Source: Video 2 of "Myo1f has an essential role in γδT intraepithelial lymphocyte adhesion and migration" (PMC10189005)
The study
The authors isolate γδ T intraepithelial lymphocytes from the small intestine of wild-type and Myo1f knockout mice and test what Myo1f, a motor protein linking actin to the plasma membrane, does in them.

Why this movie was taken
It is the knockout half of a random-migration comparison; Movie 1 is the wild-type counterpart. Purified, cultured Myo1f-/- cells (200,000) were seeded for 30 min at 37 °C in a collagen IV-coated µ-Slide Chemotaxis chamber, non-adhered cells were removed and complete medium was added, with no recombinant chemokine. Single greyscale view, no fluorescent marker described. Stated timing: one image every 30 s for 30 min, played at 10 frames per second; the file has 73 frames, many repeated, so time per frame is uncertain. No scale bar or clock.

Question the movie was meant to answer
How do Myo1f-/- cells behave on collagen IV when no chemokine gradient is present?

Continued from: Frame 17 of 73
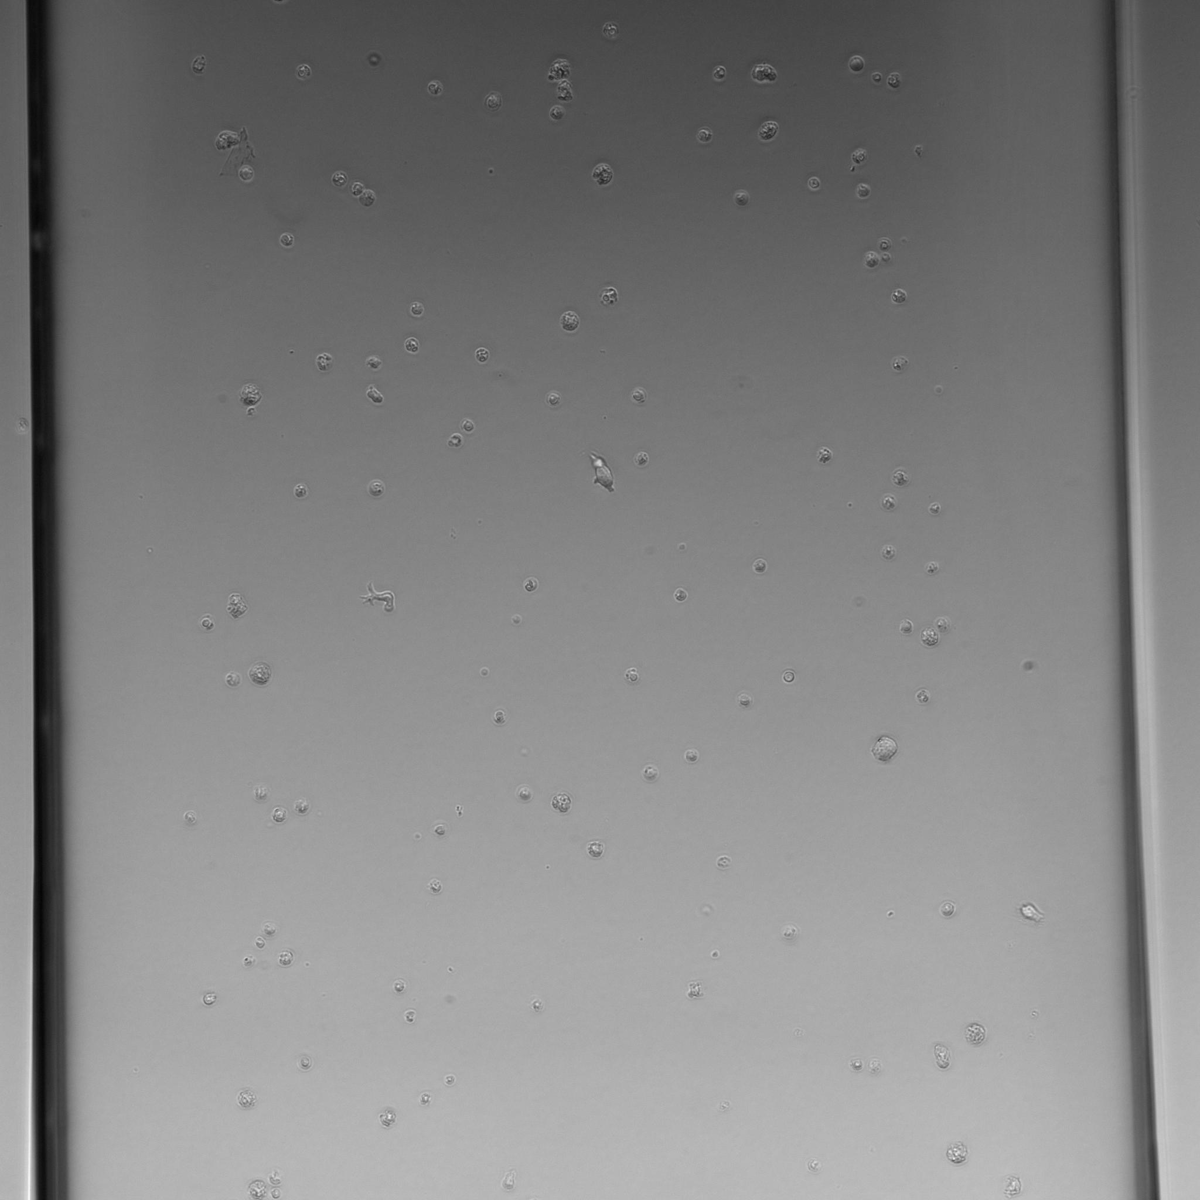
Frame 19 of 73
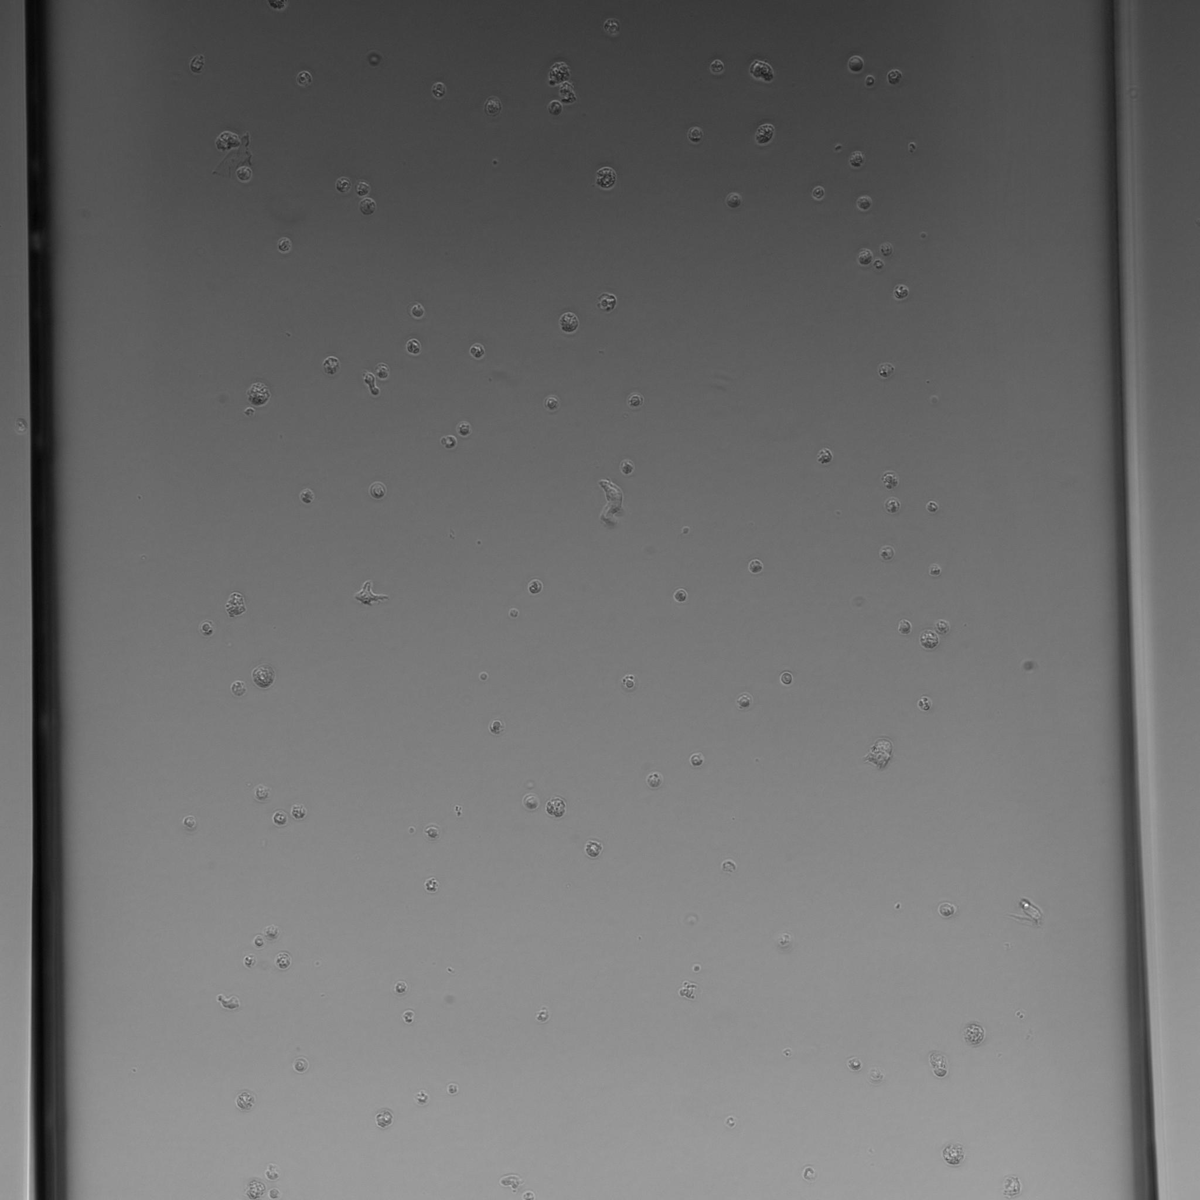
The same few active cells polarise again after rounding up. The cell by the chamber wall that was spindle-shaped before it rounded now becomes oval, then stretches into a bent body with a narrow end and moves about one diameter. Actin protrusion with new matrix grip probably drives this, and its return suggests that rounding is a pause between bouts, not an end to activity. The former rod-shaped cell, near the centre of the field, elongates until it reaches its neighbour. A large granular cell tapers, then spreads into ragged lobes; this could be ruffling or blebbing under stress.

The central cell contracts into a compact body with a short tail, then flattens into a thin crescent about half a body length further along, as if releasing old contacts before re-spreading. The multi-armed cell reels in its bulb, and its body settles over the anchored processes, leaving a spike where the bulb had been. The anchor still holds, but the recoil is more complete. The refractile cell arches, then extends a thin edge, further evidence that it is alive. Most others remain round, stepping in mixed directions.

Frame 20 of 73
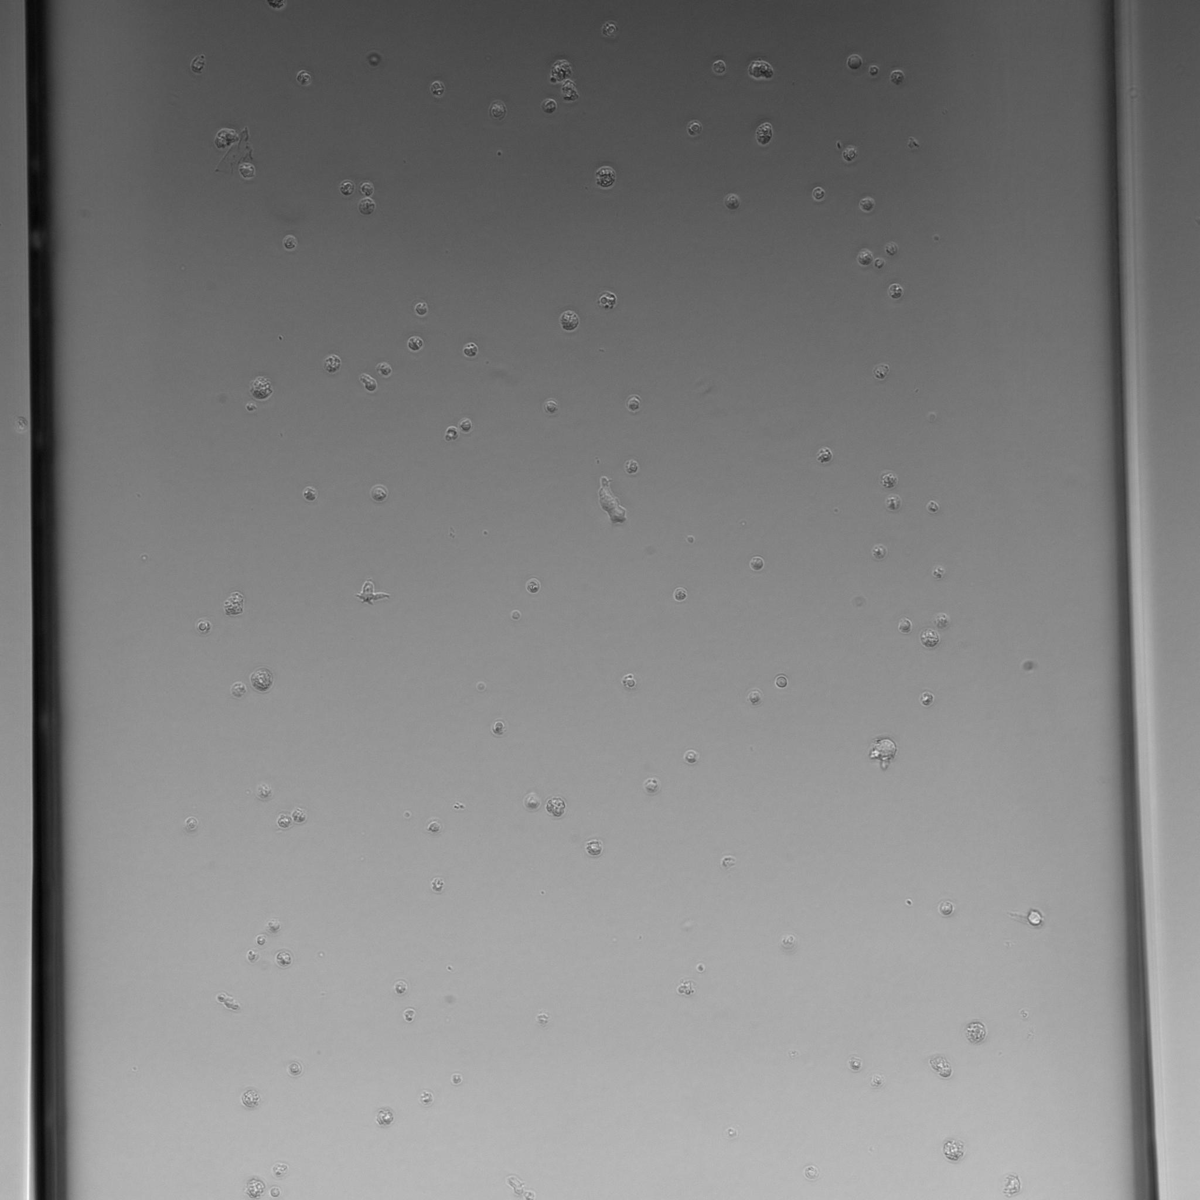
The active cells are mostly pulling in recent extensions, while a few rebuild polarity. The central cell thickens from a thin crescent into a broad body at its leading end, with a narrow tail behind, and edges on a short way along the same heading. That shape suggests its front is being strengthened, not switched.

In the multi-armed cell, one of the thin processes that had stayed fixed now swells into a rounded lobe, while the spike left by the old bulb persists on the other side. The bulge-and-recoil cycle thus begins again in a new direction around the same anchor, and a process that looked like a passive tether can take up the body. The refractile cell near the chamber wall draws its arched body into a bright ball, leaving thin strands behind, probably retraction fibres at contacts that still hold. The large lobed cell gathers its lobes to one side and pushes out a short finger, and the former rod-shaped cell shortens and separates from its neighbour.

The bent cell by the opposite wall stays elongated and becomes thinner and beaded, but gains almost no ground. Most others remain round, taking small, mixed steps.

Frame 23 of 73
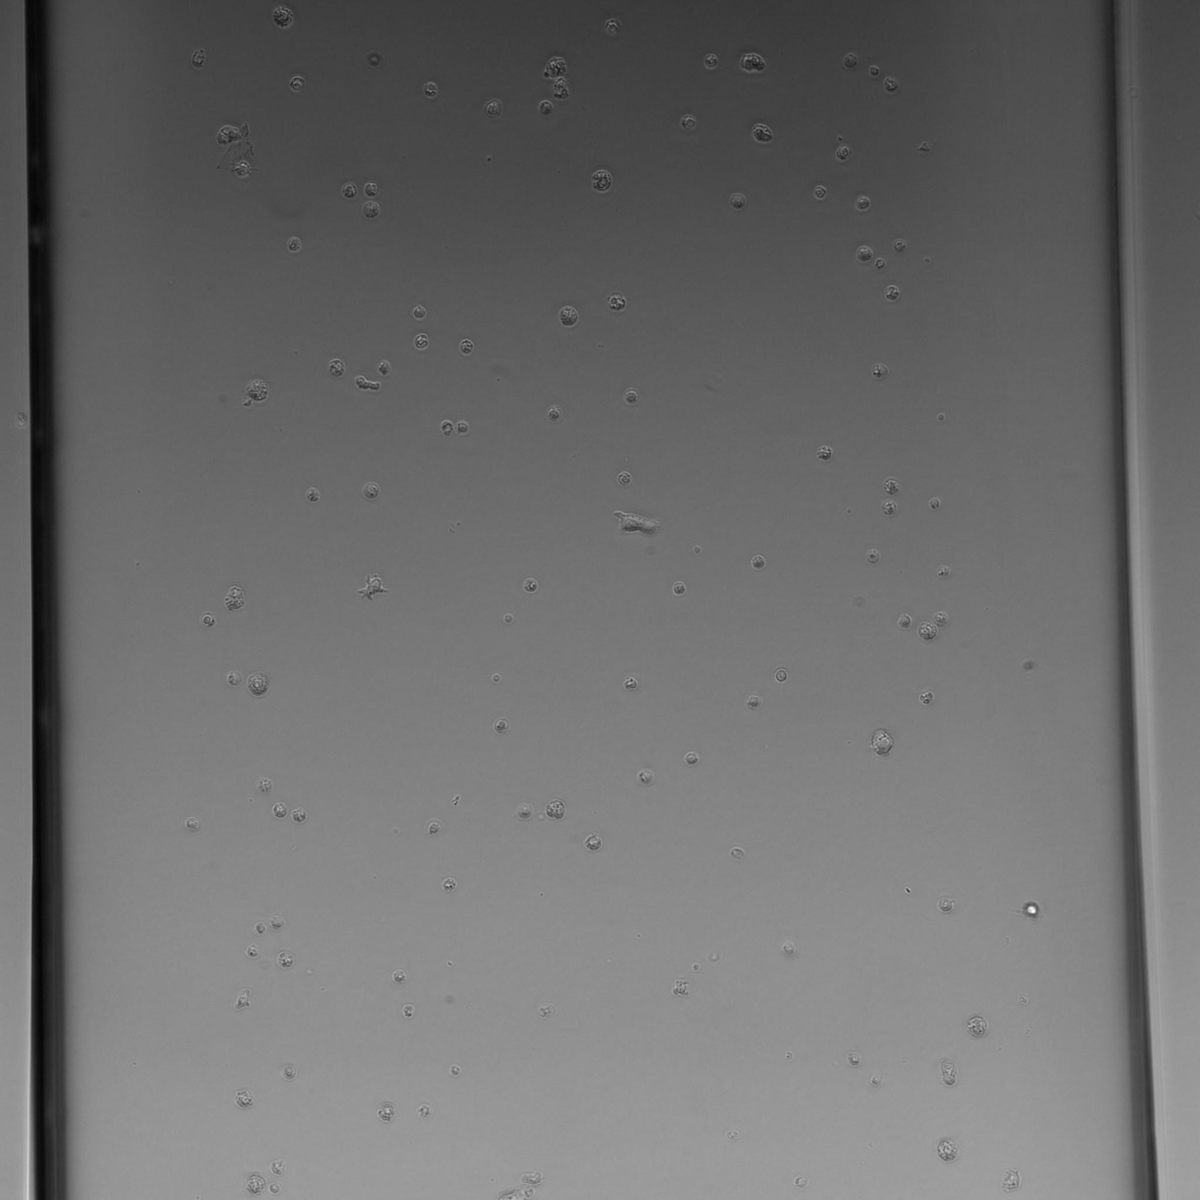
The adherent cells keep rebuilding their polarity, and the central cell veers while still advancing. It first spreads into a branched, X-like shape, gathers into a tapered body, then stretches out with its long axis swung by roughly 50 degrees and a narrow knob at one end, having shifted about half a body length. Rival actin fronts probably compete until contraction clears the losers, bending the path without reversing it.

The multi-armed cell absorbs its lobe, pushes out another, and becomes a ragged star over the same anchor. The refractile cell briefly re-spreads into a wedge, then contracts into a tight, bright ball, still joined to faint strands on the surface, so its grip fails without being wholly lost, though stress remains possible. The bent cell by the opposite wall rounds up, keeps a short tail, then turns irregular, gaining just under a diameter. The large lobed cell draws in its lobes and rounds up, while the former rod-shaped cell elongates again.

Most others stay unpolarised. In the last step about nine in ten cells slip back along the channel together, against their earlier drift and without any matching movement of the walls, so fluid flow is moving weakly held cells.

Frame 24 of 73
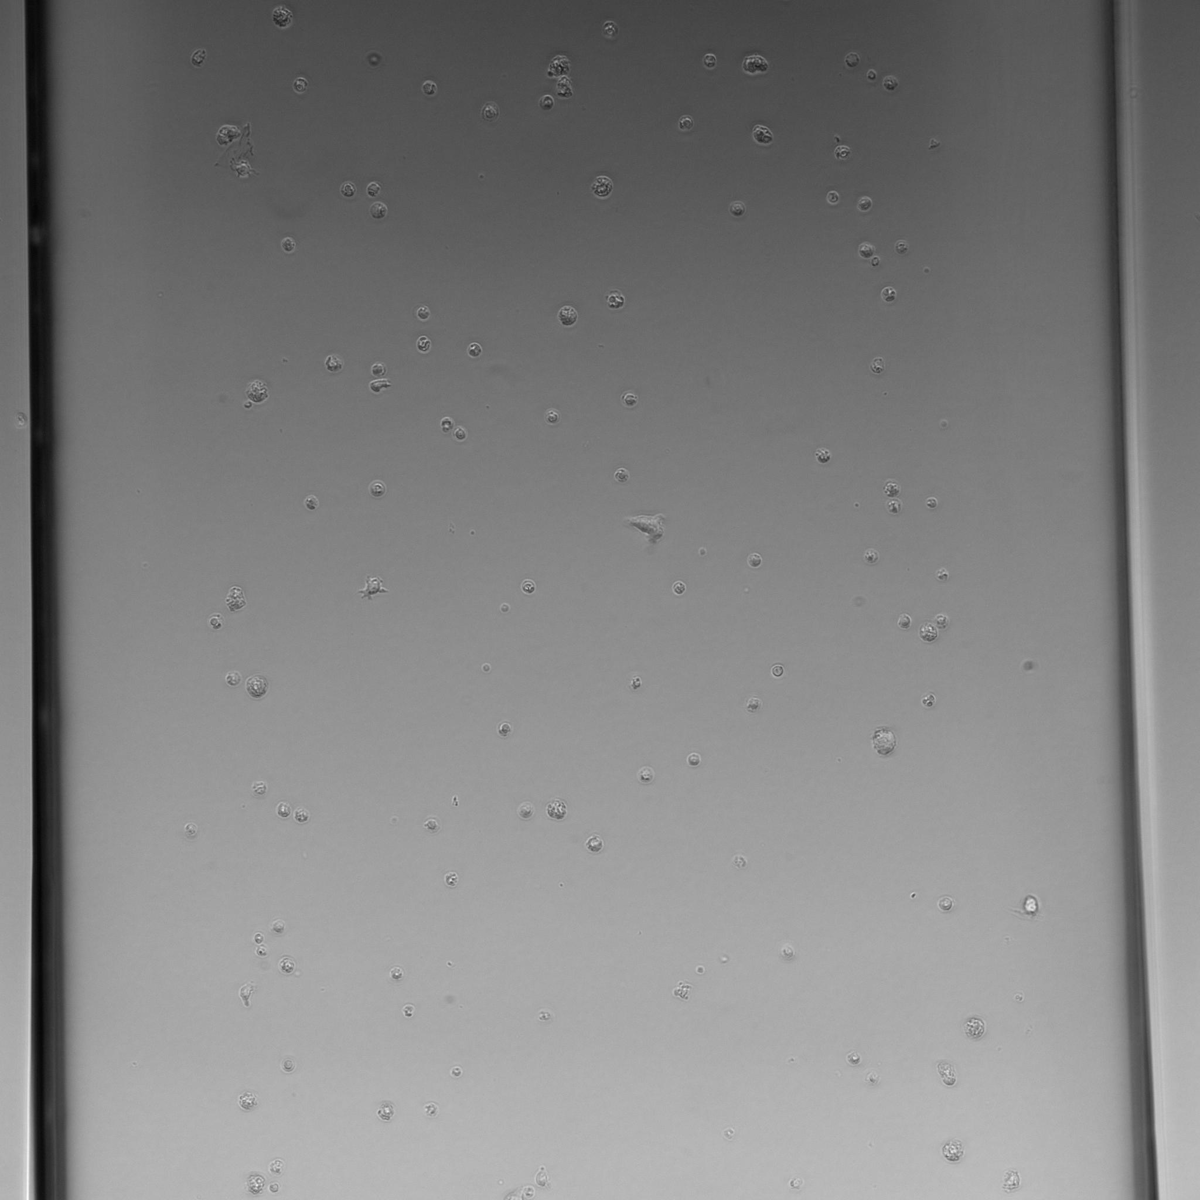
The adherent cells are spreading again after their last contractions, still with little travel. The central cell turns its elongated, knobbed body into a flat triangle with three drawn-out corners, shifting a fraction of its length further along its latest line. Several actin-rich protrusions are probably gripping collagen IV at once and pulling against each other, yet the body still gains ground, so the turn is being followed through.

The refractile cell relaxes from a tight ball into a larger oval, with the thin strands still at its base. This renewed enlargement again favours unstable grip over death. Near the opposite wall, the irregular cell regains a simple axis, a rounded body with a tapering tail, but gains less than a body length. The elongated former rod-shaped cell shortens and curls beneath its round neighbour.

The multi-armed cell keeps its star shape over the same anchor. Most others remain round and take short, mixed steps; two small ones end up side by side, which their changing spacing alone cannot attribute to active crawling.

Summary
If the file match is right, these Myo1f-/- intestinal γδ T cells crawl by coupling actin protrusion and integrin grip to actomyosin contraction. The notes follow frames 1–24, roughly the first 10–12 min if frames are 25–30 s apart; all 73 frames are distinct.

At frame 1 most cells are round and unpolarised, and they remain so. A small set of cells, largely the same ones throughout, polarises in repeated bouts without added chemokine. The central cell remakes its shape at nearly every frame, yet travels in two fairly straight runs: one from frame 1 to 9, then, after turning back beside a round neighbour at 9–11, another to frame 24. It ends about two body lengths from its start and keeps travelling afterwards. The multi-armed cell stretches and recoils around one anchor. The refractile cell by the wall spreads and collapses repeatedly. A cell by the opposite wall elongates around frames 8 and 13–15, rounds by 17 and polarises again at 19, so rounding can be a pause between bouts.

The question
The movie answers it partly. On collagen IV without a gradient, most cells stay round; once their shared drift is subtracted, they move like undirected jostling. A few protrude, spread and contract, and at least one crawls persistently. Frames 1, 9, 11 and 24 show this best for the central cell; frames 8, 12, 19 and 24 show the anchored one. If these are knockout lymphocytes, Myo1f is not essential for protrusion, polarity or persistent displacement, although the central cell, much larger than its neighbours, could be another cell type.

Whether loss of Myo1f reduces speed or persistence remains open. In the wild-type movie cells drift about three times further along the channel over the first 24 frames. After local drift is subtracted, step sizes are similar; wild-type cells end further away early on, but not in frames 49–72. One movie per genotype, with unequal flow, cannot settle it.

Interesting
First, the multi-armed cell keeps its thin processes in place while its body stretches (frames 8 and 12) and recoils (19 and 24); at 20 one of those processes itself swells into a lobe. It may fail to release integrin contacts. In neutrophils, Myo1f loss strengthens adhesion to integrin ligands, mostly through β2 integrin (PMC7177449), but these cells may differ. I am confident of the anchoring, not the cause. Imaging β1 and β2 integrins with F-actin, and blocking each, would test it; wild-type cells would show whether Myo1f matters.

Second, about four in five tracked cells end up displaced the same way along the channel by frame 24, typically by about a diameter, and nine in ten slip back together at 23, while the walls stay put along that axis. Residual flow acting on weakly held cells is likely, superimposed on individual movement. Tracer beads, a measured-shear detachment assay and myosin inhibition would separate these.

Third, the refractile cell repeatedly collapses and re-spreads (compact at 12, arched at 19, ball at 23, oval at 24) while thin strands stay on the surface beside it. Unstable grip or faulty membrane-cortex attachment could explain this, as could stress; my confidence is low. A viability dye with membrane-tension measurements and Myo1f re-expression would discriminate.

